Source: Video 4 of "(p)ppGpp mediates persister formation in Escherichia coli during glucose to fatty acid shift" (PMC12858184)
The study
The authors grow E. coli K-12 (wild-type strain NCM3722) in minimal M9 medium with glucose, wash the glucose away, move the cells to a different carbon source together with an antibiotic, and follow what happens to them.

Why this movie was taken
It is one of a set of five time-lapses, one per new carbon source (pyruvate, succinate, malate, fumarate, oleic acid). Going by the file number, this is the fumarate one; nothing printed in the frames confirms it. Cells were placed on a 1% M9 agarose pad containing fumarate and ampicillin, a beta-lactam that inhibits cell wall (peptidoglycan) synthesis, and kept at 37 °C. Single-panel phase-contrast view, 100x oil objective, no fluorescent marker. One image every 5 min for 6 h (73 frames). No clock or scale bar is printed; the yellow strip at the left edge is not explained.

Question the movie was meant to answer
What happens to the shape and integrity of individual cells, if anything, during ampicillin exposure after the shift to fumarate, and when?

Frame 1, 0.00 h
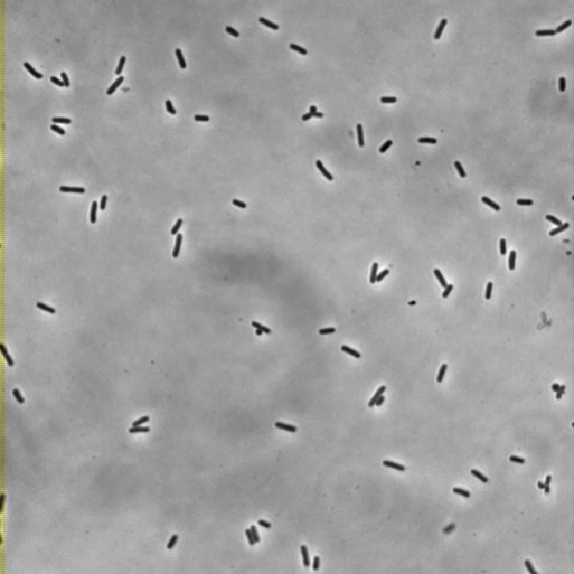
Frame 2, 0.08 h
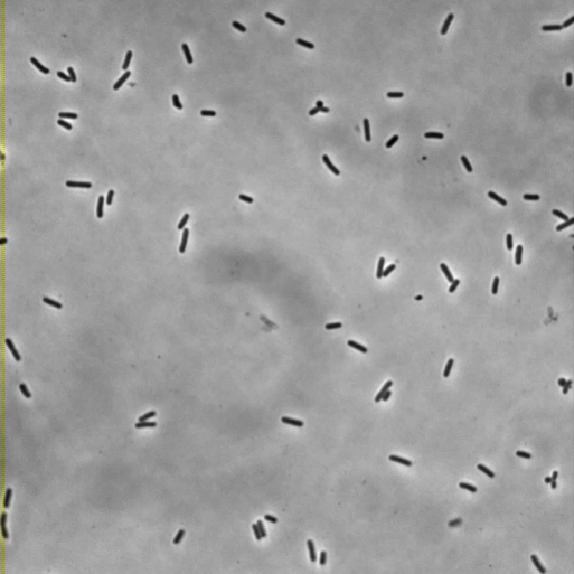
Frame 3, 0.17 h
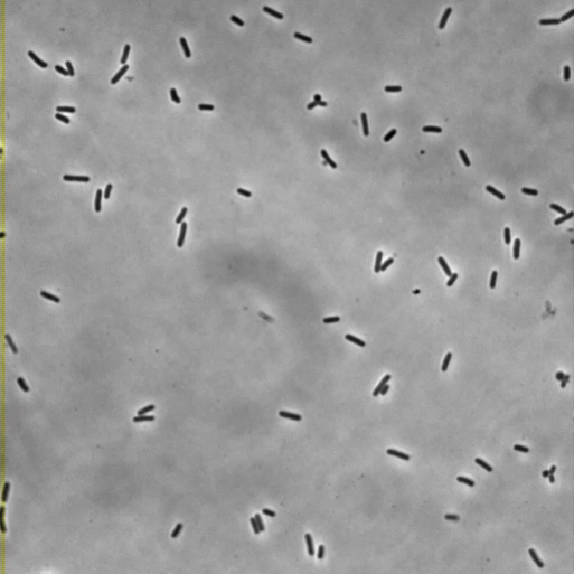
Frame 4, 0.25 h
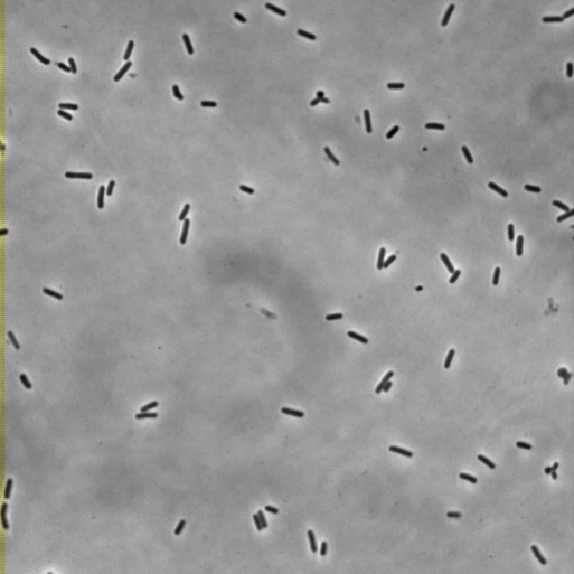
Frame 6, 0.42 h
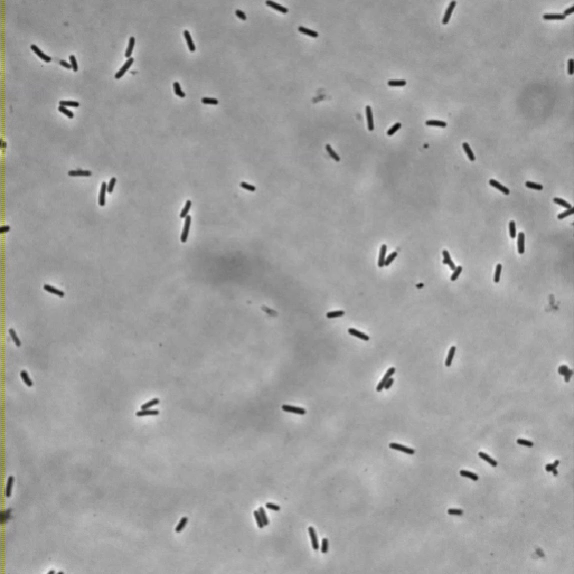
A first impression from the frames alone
Nearly all rods elongate immediately after the shift to fumarate, with no visible lag. Seen and measured in the notes: smooth rods lengthen by a median of 6% by 0.25 h and 13% by 0.50 h, at about 0.24 per hour to nearly 1.0 h, at constant width. Established: another study reported that only about 0.1% of cells resumed growth after a glucose-to-fumarate shift (PMC4299493), the rest being dormant and tolerant. Inference: these cells may run on reserves or carried-over glucose, this strain may switch faster, or wall expansion may briefly continue without net biomass growth. The background gives no reason to expect uniform growth.

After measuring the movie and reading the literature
Rods keep lengthening after the switch to fumarate
After a move from glucose to fumarate with ampicillin, 15 of the 16 bacteria that could be followed grew longer from the first images, by about 12% in half an hour; what feeds this lengthening, and whether the cells gain mass, was not tested.

What this movie cannot tell comes first. There is no carbon-free pad, no ampicillin-free pad, no biomass signal and no replicate, so the fuel behind any lengthening and any gain in mass are untested. The nearest control, oleic acid, does not separate cleanly from fumarate in the first half hour: 0.06 per hour with a CI of -0.02 to 0.24.

What is seen is simple. Bacteria switched from glucose to a gluconeogenic food usually pause, and one study of glucose to fumarate found about one cell in a thousand resuming. Here, 15 of the 16 rods that could be followed lengthened over the first half hour, at a median 0.23 per hour (CI 0.185-0.244), with a median gain of 5% at 0.25 h and 12% at 0.5 h. The count covers 16 of 57 objects in the field. A mask-based measure is noisier and gives 10 of 12. One rod shortened. The montage shows lengthening by eye, and blurring shortens rods rather than lengthening them. Width was not constant: it fell by 5-13% after 0.58 h in the few rods left, so a steady gain in area is not established.

Other movies partly agree. Succinate rods start at 0.09 per hour and reach 0.20 in the next half hour (12 of 12); this slow start is clearly different from fumarate. Malate rods lengthen at about 0.44 per hour, but only six were followed and the interval overlaps fumarate. Oleic acid rods show no lengthening after 1 h (0 of 4), and look unchanged by eye. Pyruvate could not be tracked.

Growth on fumarate is my best reading, at about 62%. Reserves or leftover glucose come next; against them, cells moved from glucose to carbon-free medium stop elongating within minutes. Wall extension without mass gain is also open. 'No lag' applies only from the first frame, as the wash-to-image time is not stated.

The source paper already infers quick growth resumption from bulk data, though I could not view Fig S1. ppGpp is not raised after the fumarate shift. Fig 1B, however, shows little killing in liquid at about 2 h. The clash with the dormant-majority report may reflect ice-cold carbon-free washing, but this group's liquid assay uses such washes too.

Verdict: real lengthening in the rods counted, adding single-cell numbers to a conclusion already in the paper. Useful next: a carbon-free ampicillin pad, an ampicillin-free fumarate pad and a recorded mounting time.

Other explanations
1. Reserves or carried-over glucose: about 20%. Not tested (no carbon-free pad). For: the microscopy wash is barely described; oleic acid cells may also lengthen by 4-5% in 0.5 h. Against: E. coli moved from M9 glucose to carbon-free M9 stops elongating within minutes (PMC13639054); lengthening lasts 0.5-1 h here and 2 h or more in succinate.
2. Wall extension without mass gain (ampicillin softening, warming, osmotic relaxation): about 13%. Not tested. For: width falls 5-13% after 0.58 h, so the area gain is unclear. Against: a one-off step should saturate, yet the slope holds (0.247 then 0.255/h).
3. Focus or brightness artefact: about 3%. Blur shortens lengths; in succinate a contrast rise of about 1.5-fold between frames 4 and 5 moved median length by about 0.5%.
4. Survivor bias: about 2% for the whole effect. It affects late medians; slopes are within-cell.

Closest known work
Nearest: PMC12858184 (opened, source): quick growth resumption inferred from bulk data for the same shift. Left as new: a per-cell elongation rate in this movie and the slower start in succinate.
PMC4299493 (opened, Kotte 2014): glucose-to-fumarate, 0.1% of cells resume growth; opposite outcome, different assay and handling.
PMC7510564 (opened, Heinemann, Basan and Sauer 2020): studies disagree because of washing (ice-cold carbon-free, about 20 min, versus warm, 2-3 min); schematic for acetate.
PMC13639054 (opened): a switch to carbon-free medium stops single-cell elongation at once.
PMC8738977 (opened): NCM3722; multi-hour lags for glycolytic-to-gluconeogenic shifts, which differs from what is seen here; no single-cell fumarate data in the passages read.
PMC8963472 (opened): same lab and strain, fatty acid shifts; discusses the glucose-to-fumarate dormancy result.
PMC11575164 (opened): same pad method; no lysis after glucose to oleic acid.
PMC8372035 (opened): mechanics of beta-lactam bulging and lysis; no nutrient shift.
PMC3640066 (abstract only): some cells sustain growth through a glucose-lactose shift.
PMC7442741 (Basan 2020): not available to open.

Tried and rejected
Drift by phase correlation failed in the pyruvate movie; its cells could not be tracked and per-frame lists give two rods near y=500-510 going from about 28.8 to 30.5 px between frames 5 and 8, too few to count. Solidity-masked lengths lost many touching cells (19 rods); profile lengths kept 21. Malate kept only 3 profile tracks, so 6 mask tracks were used; one of these has a slope of -0.03/h. The oleic acid rise to 1.066 at 1 h rests on 6 small cells: it is neither accepted as growth nor dismissed. One combined run returned nothing and was split. Progressive defocus tested and rejected. Not run: an independent area or volume measure, and a direct statistical test of oleic acid against fumarate.

